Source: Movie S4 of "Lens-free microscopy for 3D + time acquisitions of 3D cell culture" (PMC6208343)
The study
The authors built a label-free, lens-free holographic microscope that works inside an incubator, and use it to film 3D cultures of RWPE-1 cells (immortalised, non-neoplastic human prostate epithelial cells) over many days. Volumes are computed from images taken at many angles in red, green and blue light.

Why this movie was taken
It is a region of interest from the first experiment, in which untreated cells were seeded on the surface of a Matrigel drop, without added beads. It is a single panel, apparently an xy projection. There is no fluorescent marker: brightness comes from the reconstructed light scattering, and colour codes depth (blue highest, red deepest; the exact range for this crop is not stated). Green outlines are drawn by the authors around the cell clusters of interest. The printed clock is HH:MM since the start of the culture, from 67:51 to 277:09, roughly 70 min per frame if evenly spaced. Scale bar 200 µm.

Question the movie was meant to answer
How do the outlined clusters behave over several days, in position, shape and size, and in relation to each other and to the cells around them?

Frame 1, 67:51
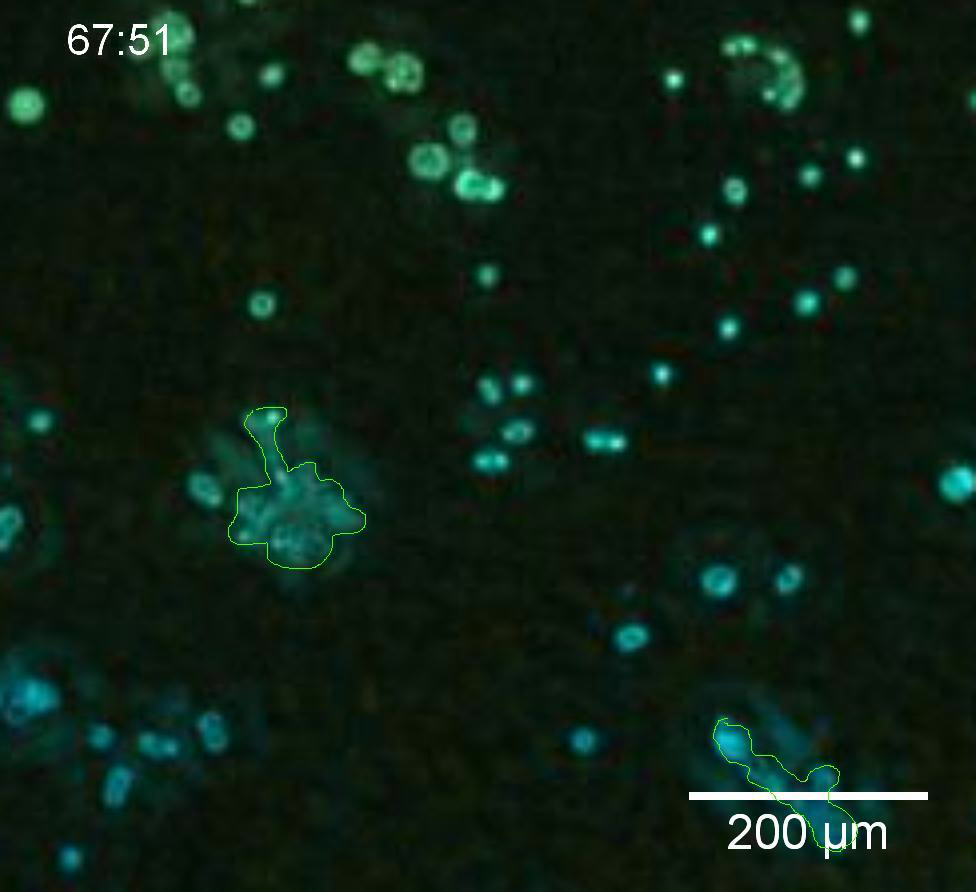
RWPE-1 cells are non-cancerous prostate epithelial cells that keep much of their basal character, and in Matrigel, a laminin-rich basement-membrane gel, they typically divide and organise into rounded acini or, under some conditions, branched structures. Integrins grip the matrix, cadherins hold neighbours together, and actomyosin supplies the pulling force. The movie asks whether multicellular clusters stay put and grow, or move, reshape and join one another and nearby cells.

Nearly three days into culture, the population is in mixed states. Most cells are still rounded singles, pairs or small groups, roughly 15–30 µm per body. The touching pairs could be recent daughters or cells that met, which one frame cannot settle. Their depth shifts gradually across the field, as expected for cells lying on the curved surface of a drop. The bright rims come from scattering and do not show that lumens have formed.

The two outlined clusters have already given up compact, rounded form. One is a lobed, spread body about 100 µm across with a slender arm some 50 µm long that ends in a bright knob, probably a cell leading outward or a neighbour being contacted. The other is a chain about 150 µm long. Both look more like spreading, invasive-style outgrowth into or along the matrix than quiet acini.

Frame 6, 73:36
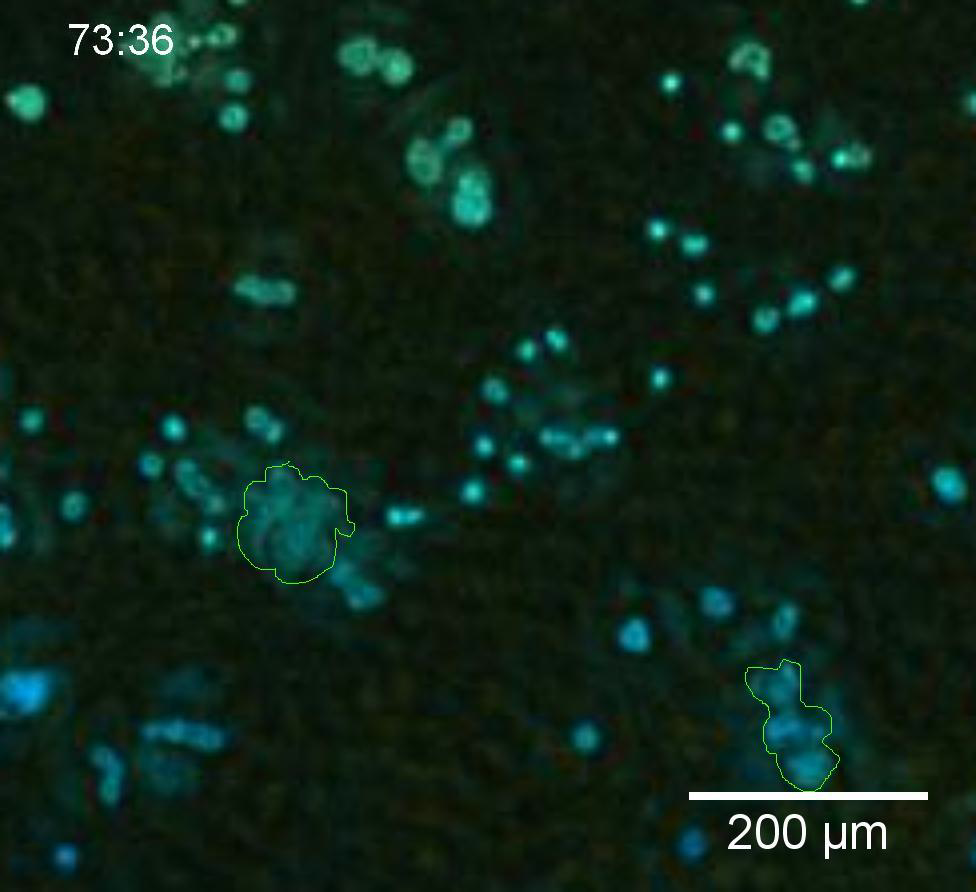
The two clusters behave as dynamic, loosely held collectives: over about six hours they put out arms, pull them in and exchange cells with their surroundings. This corrects my reading of steady invasive outgrowth. The larger cluster lost its first arm within about an hour, put out another toward its neighbours, rounded up, briefly extended once more, and is compact again at roughly 100 µm. Its core barely moved.

Small bodies appear where the first arm ended, and one seems to join the lone cell beyond, now a three-body chain. Another leaves the opposite flank and travels some 90 µm toward the central group, about 20 µm/h, far too fast for growth. That suggests shedding, though at this sampling I cannot exclude cells arriving from nearby.

The chain-like cluster contracted, left a body apart, then reconnected with it, shifting about 50 µm. Probably protrusion, actomyosin contraction and remodelled cadherin contacts alternate. Several isolated cells stayed nearly still, so this is not drift.

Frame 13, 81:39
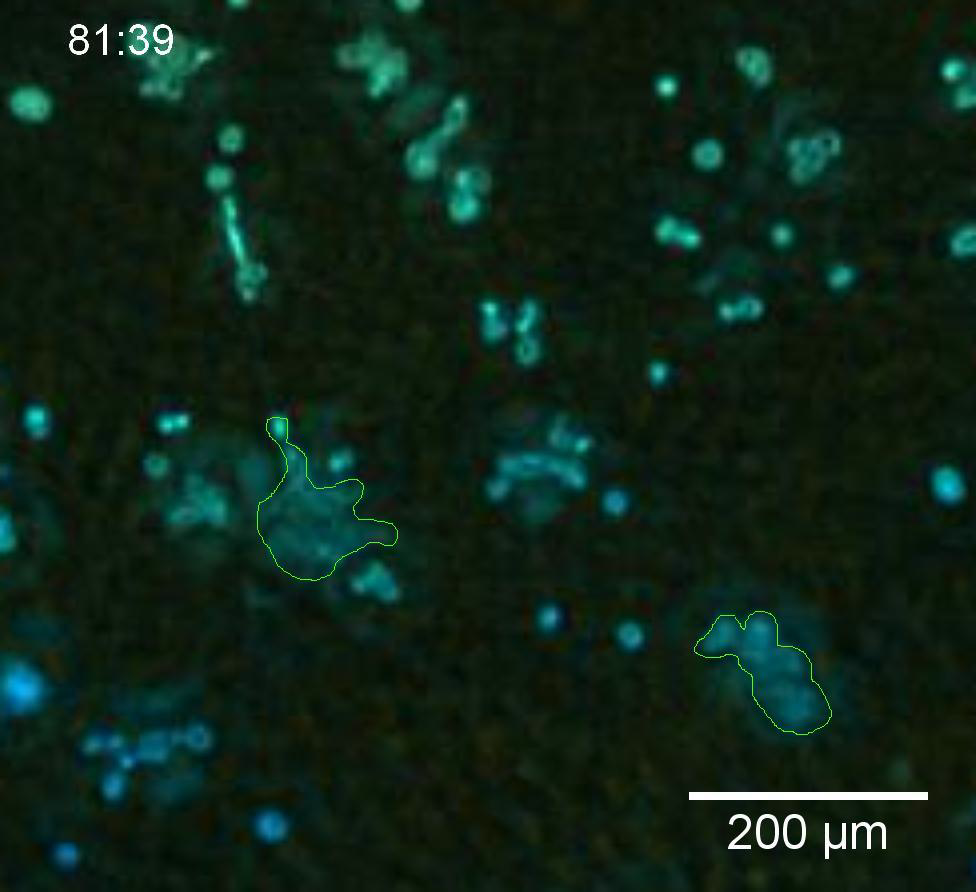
The clusters are growing by picking up neighbours as well as protruding, and this shifts my earlier reading: an "arm" can be a visiting cell or group. The elongated group beside the larger cluster docks onto it within about two hours, stays attached for several hours, then is separate again by 80:30. A small body just above becomes the tip of a second arm, which reaches roughly 75 µm and may have captured another body before shortening. Two new lobes now face the central cells, while the core has shifted only about 20 µm.

The chain-like cluster first contracts into a compact body, then lengthens toward the cells next to it. Those cells no longer stand alone, so they have probably joined.

Scattered singles also gather into groups and short strands within hours, too fast for division alone. Probably cells migrate, pull on neighbours or matrix, and stabilise only some cadherin contacts. One small group instead stretches into a line of about 135 µm, so cohesion remains reversible.

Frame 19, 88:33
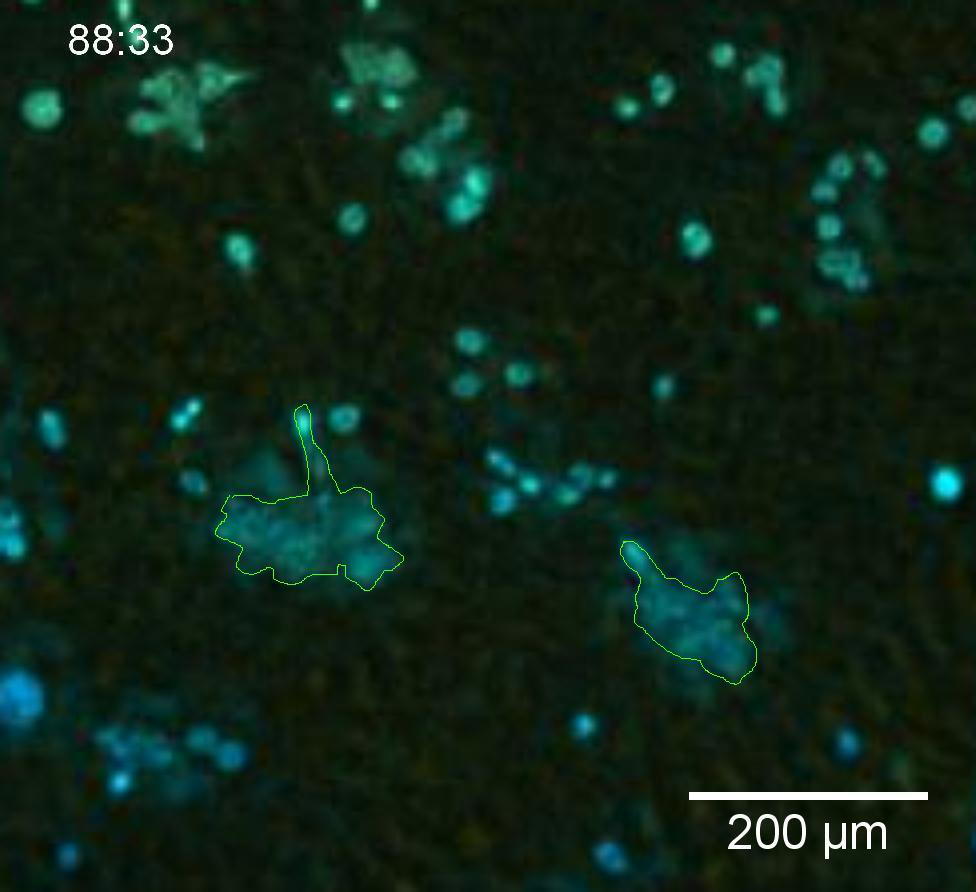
Capture now outpaces release at the larger cluster, while the second cluster migrates as a unit. The larger one takes in the small group at its flank within about an hour, then by 85:06 the elongated neighbour that had docked and left. All remain joined as a body roughly 155 µm wide, so these contacts have probably strengthened. Its arm, unlike earlier ones, persists for seven hours with its bright tip almost fixed, suggesting a matrix or cell anchorage under tension.

The second cluster first becomes compact, then advances toward the central cells. Its rear follows, shifting about 80 µm, mostly after 86:15, so this is translocation, not just elongation. Two single cells in its path cease to stand apart, probably incorporated at its leading end.

Cohesion stays selective: the stretched strand breaks, leaving a near-stationary pair while its other part apparently joins the group above, now star-shaped. Small central groups scatter into singles.

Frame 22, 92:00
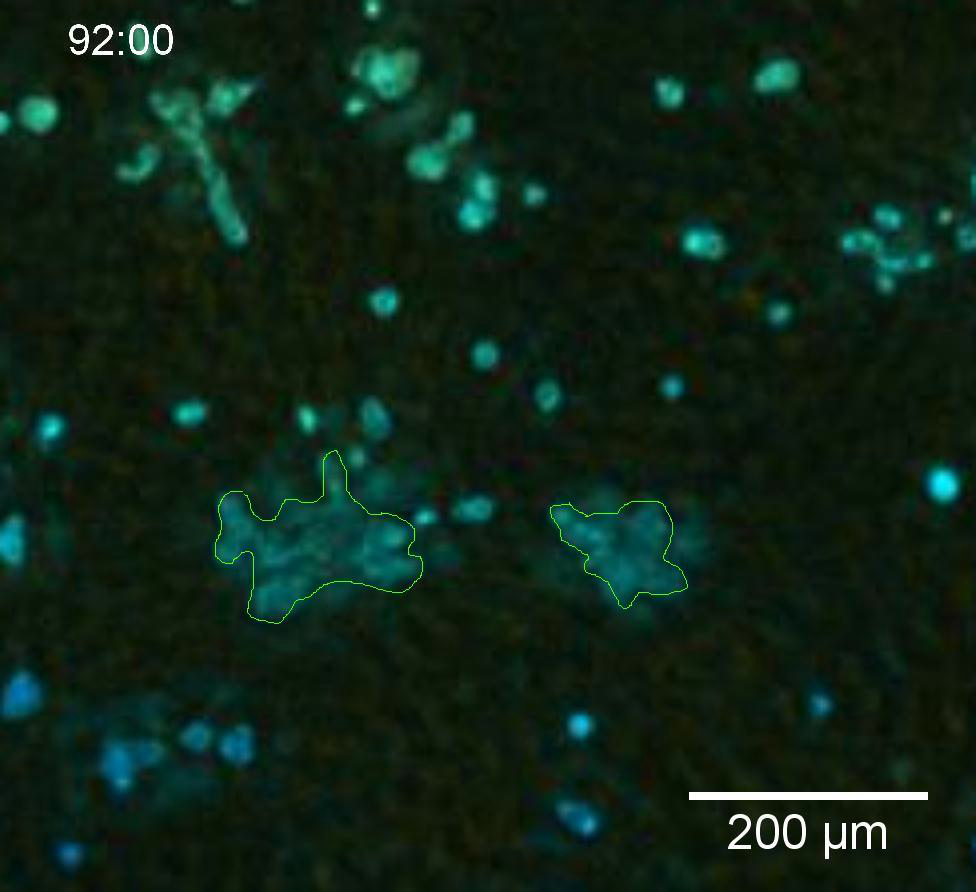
The second cluster now crawls as a unit by reaching, gripping and pulling up its rear. By 89:42 its front has joined the string of cells ahead, stretching the whole body to about 220 µm. Over the next two hours it shortens to roughly half that length, leaving the cluster some 80 µm nearer the larger one. Probably the captured cells hold the matrix through integrins while actomyosin tension, passed through cadherin contacts, hauls in the rear. An isolated cell farther out barely moves, which argues against drift. The gap between clusters narrows from about 180 to 110 µm, with a few leftover bodies between them.

The larger cluster spreads slightly but releases again. Its arm thickens, then shortens, leaving a bright body where the tip had been, so that tip was probably an anchored cell whose contact gave way.

The star-shaped group extends a roughly 110 µm strand that takes in a lone cell, while shedding a small flank group.

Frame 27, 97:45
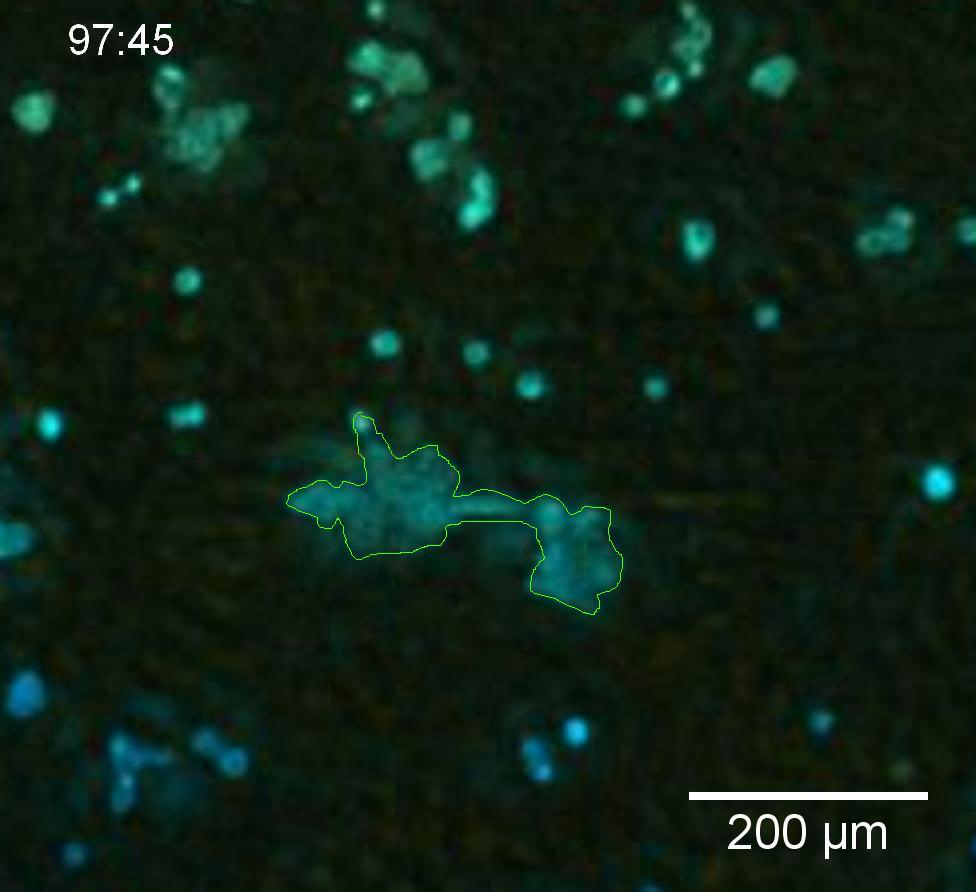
The two clusters have merged into one body, joined by a bridge and now contracting across it. By 93:09 the larger cluster had taken in the leftover bodies between them as an arm, while the second stretched forward, cutting the gap from about 110 to 20 µm. By 94:18 a strand about 100 µm long linked them. The bridge is roughly one cell wide, so captured cells probably became stretched links, held end to end by cadherin contacts.

Over the next 3.5 h the bridge shortens to about 65 µm and the whole body from about 345 to 280 µm. Both far ends move inward, so each side is pulled, as expected if actomyosin tension crosses the new junctions. Nearby single cells barely shift, arguing against gel-wide shrinkage.

The larger cluster's flank arm also regains the bright body it had released, then thickens as another neighbour apparently joins. Elsewhere, the star-shaped group withdraws its strand and compacts, while a single cell leaves its vicinity.

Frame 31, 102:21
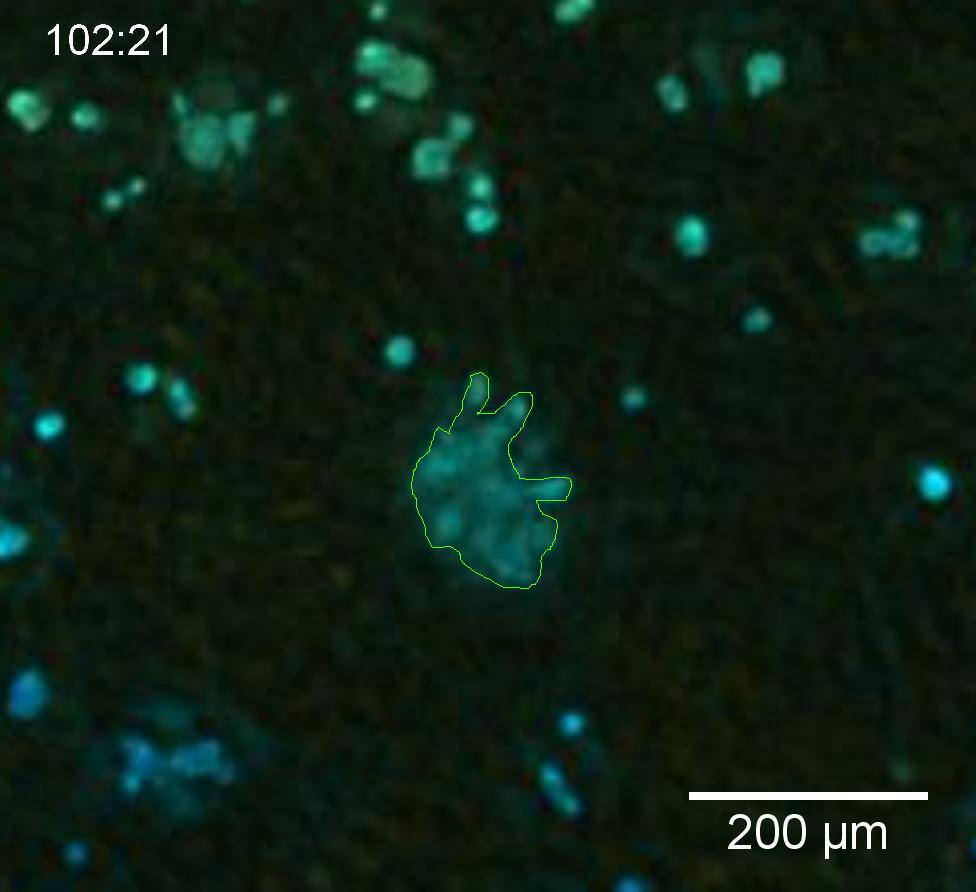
The merged clusters now behave as one cohesive tissue: the bridge shortens, thickens into a broad neck by 100:03, and loses its waist by 101:12. The larger cluster's trailing lobe is drawn in first, by 98:54. Total length then falls from about 280 to 180 µm as the two far ends move inward by roughly 100 and 50 µm. Actomyosin tension, plus tissue surface tension favouring more cell-cell contact, probably drives this rounding; growth would not shorten it.

The compact body soon extends three new arms. Two reach toward two single cells that no longer stand alone, so those cells probably became arm tips. Before joining, they shifted some 10–20 µm toward the body, as did other nearby singles, while distant cells stayed still. This refines my last note: the cluster may be pulling the matrix locally, although attracted migration could look similar.

Elsewhere, a lone cell crawls about 90 µm toward a pair, and two groups lying higher on the drop join into one strand.

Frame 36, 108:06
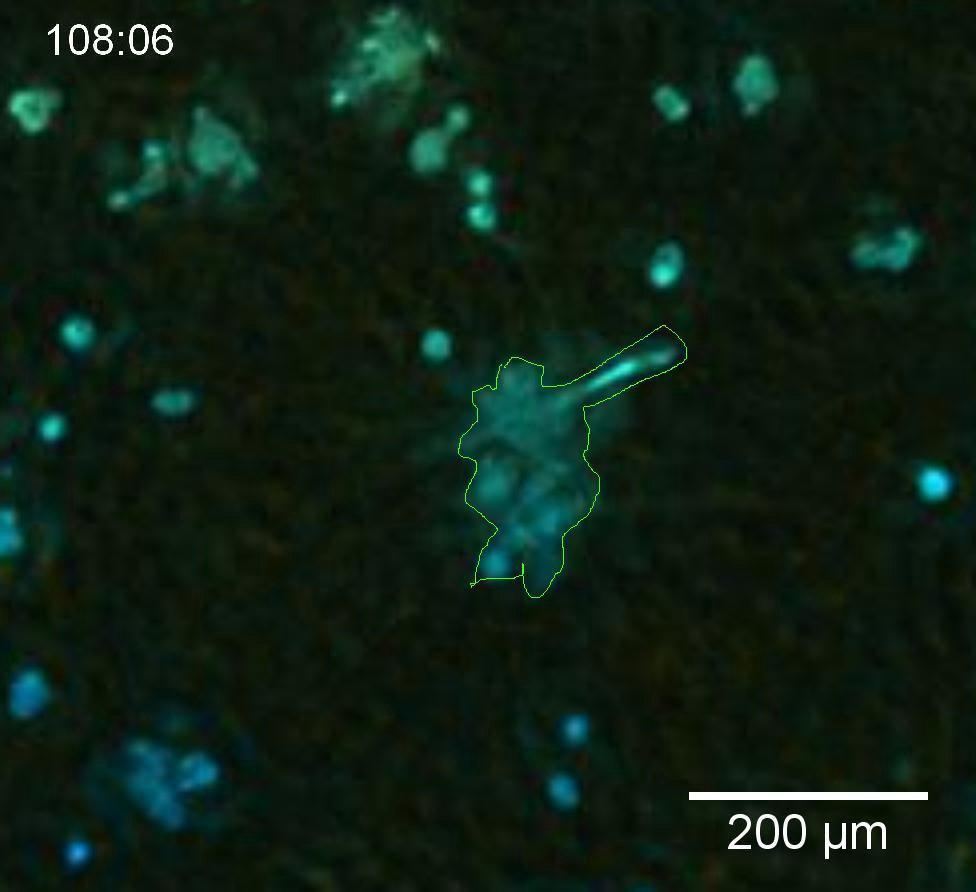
The merged cluster keeps recruiting cells, now through a long pulling strand, while moving as a whole. Two of its three arms shorten by 103:30. The nearest single cell then shifts about 18 µm inward and by 104:39 no longer stands alone, probably having joined the flank arm. That arm lengthens, reaching about 100 µm by 108:06. Meanwhile a second cell speeds up over some 40 µm toward it, elongates along the arm's axis, and apparently becomes its tip. The cell's stretching suggests tension before contact, through the matrix or an unresolved thin protrusion, though directed migration could also explain it. The arm's bright core is probably a taut, aligned cell.

The body shifts about 35–40 µm toward these captures, consistent with the strand acting as a traction anchor. Two other neighbours also move about 30 µm toward it, but a nearby pair and a distant cell barely move. One farther cell instead crawls some 65 µm away, so attraction is not universal.

The higher-lying strand contracts into a compact group.

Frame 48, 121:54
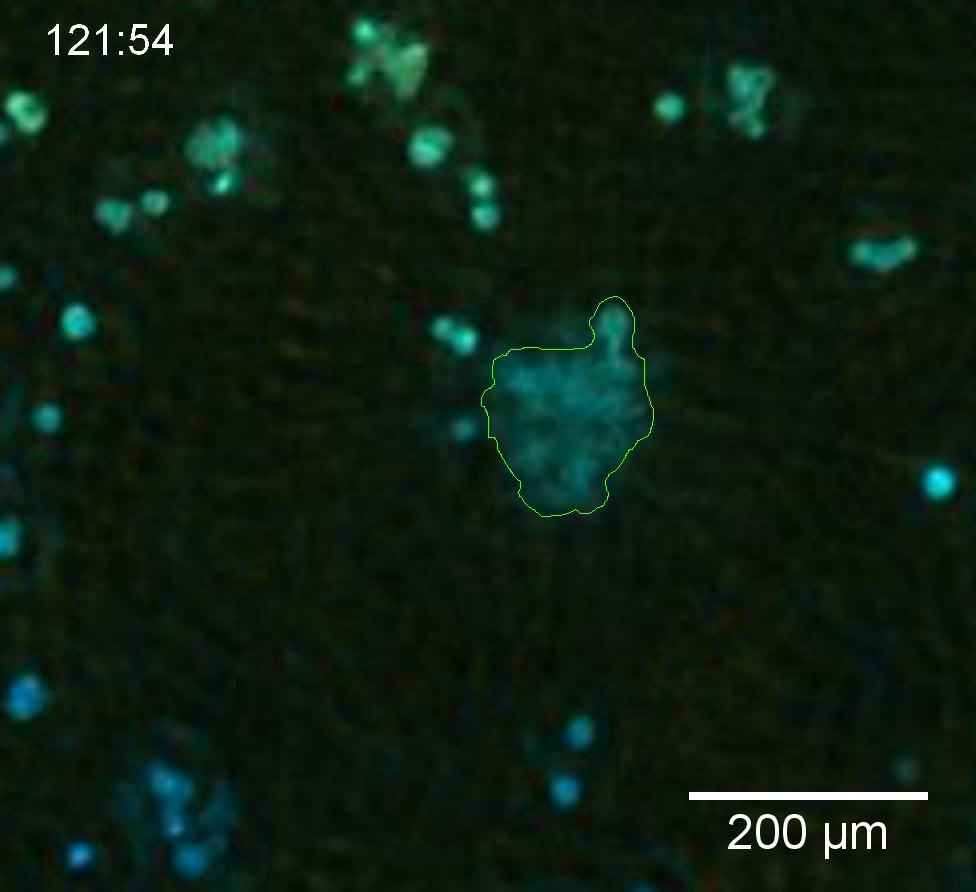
The merged cluster has used its long arm as a towline, moving about 45 µm toward it and rounding up. The tip holds still until 110:24, then advances about 35 µm by 112:42 while the opposite end draws in about 60 µm. At 113:51 the tip is a bead on a thin neck some 45 µm farther out, but it has fallen back by 115:00, so the front cell probably overreached, or another cell briefly docked. The arm then shortens and is absorbed by 119:36. Holding, rear retraction and then absorption fit an integrin-anchored front with actomyosin tension running through the tissue. This supports the traction-anchor idea, though force is not measured. The body goes from about 200 µm long to roughly 140 µm across in both directions, so rounding dominates over growth.

A single cell beyond the arm barely moves for nine hours, then closes in after 117:18. By 120:45 it no longer stands alone and probably forms the new short arm. Exchange runs both ways: a lobe bulges from the far flank at 117:18, and a small body later lies outside that side, probably shed. The neighbouring single becomes a touching pair, by division or an unseen arrival, yet stays separate. Distant cells remain still, while another group loosens.

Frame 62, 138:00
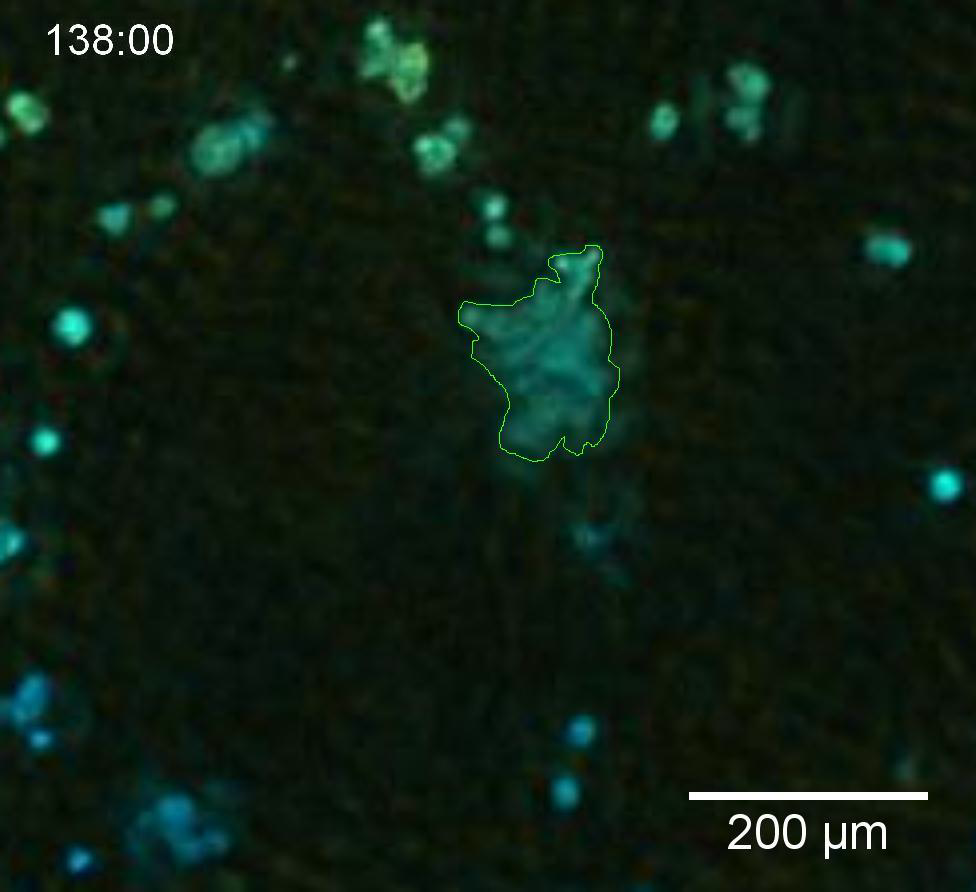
The merged cluster keeps travelling by reach, hold and haul, but now tests its attachments and changes heading toward the central cells. Its short arm lengthens by 124:12, then is gone by 127:39 with little net advance, so that grip probably failed. A second arm extends by 132:15. Its tip then stays nearly fixed while the body closes up and the rear draws in, about 45 µm overall, mostly after 127:39. Probably integrin adhesions held this time, letting actomyosin tension pull the tissue forward.

The touching pair barely moves until 132:15, then by 135:42 forms the tip of a new flank arm at almost the same spot. The cluster thus reached the pair, rather than attracting it, and by 138:00 the body has broadened toward it. The next pair ahead shifts some 20 µm inward, yet remains separate.

The small flank body disappears by 124:12, probably recaptured. A faint body behind the rear at 138:00 could be newly shed, or have arrived from another depth.

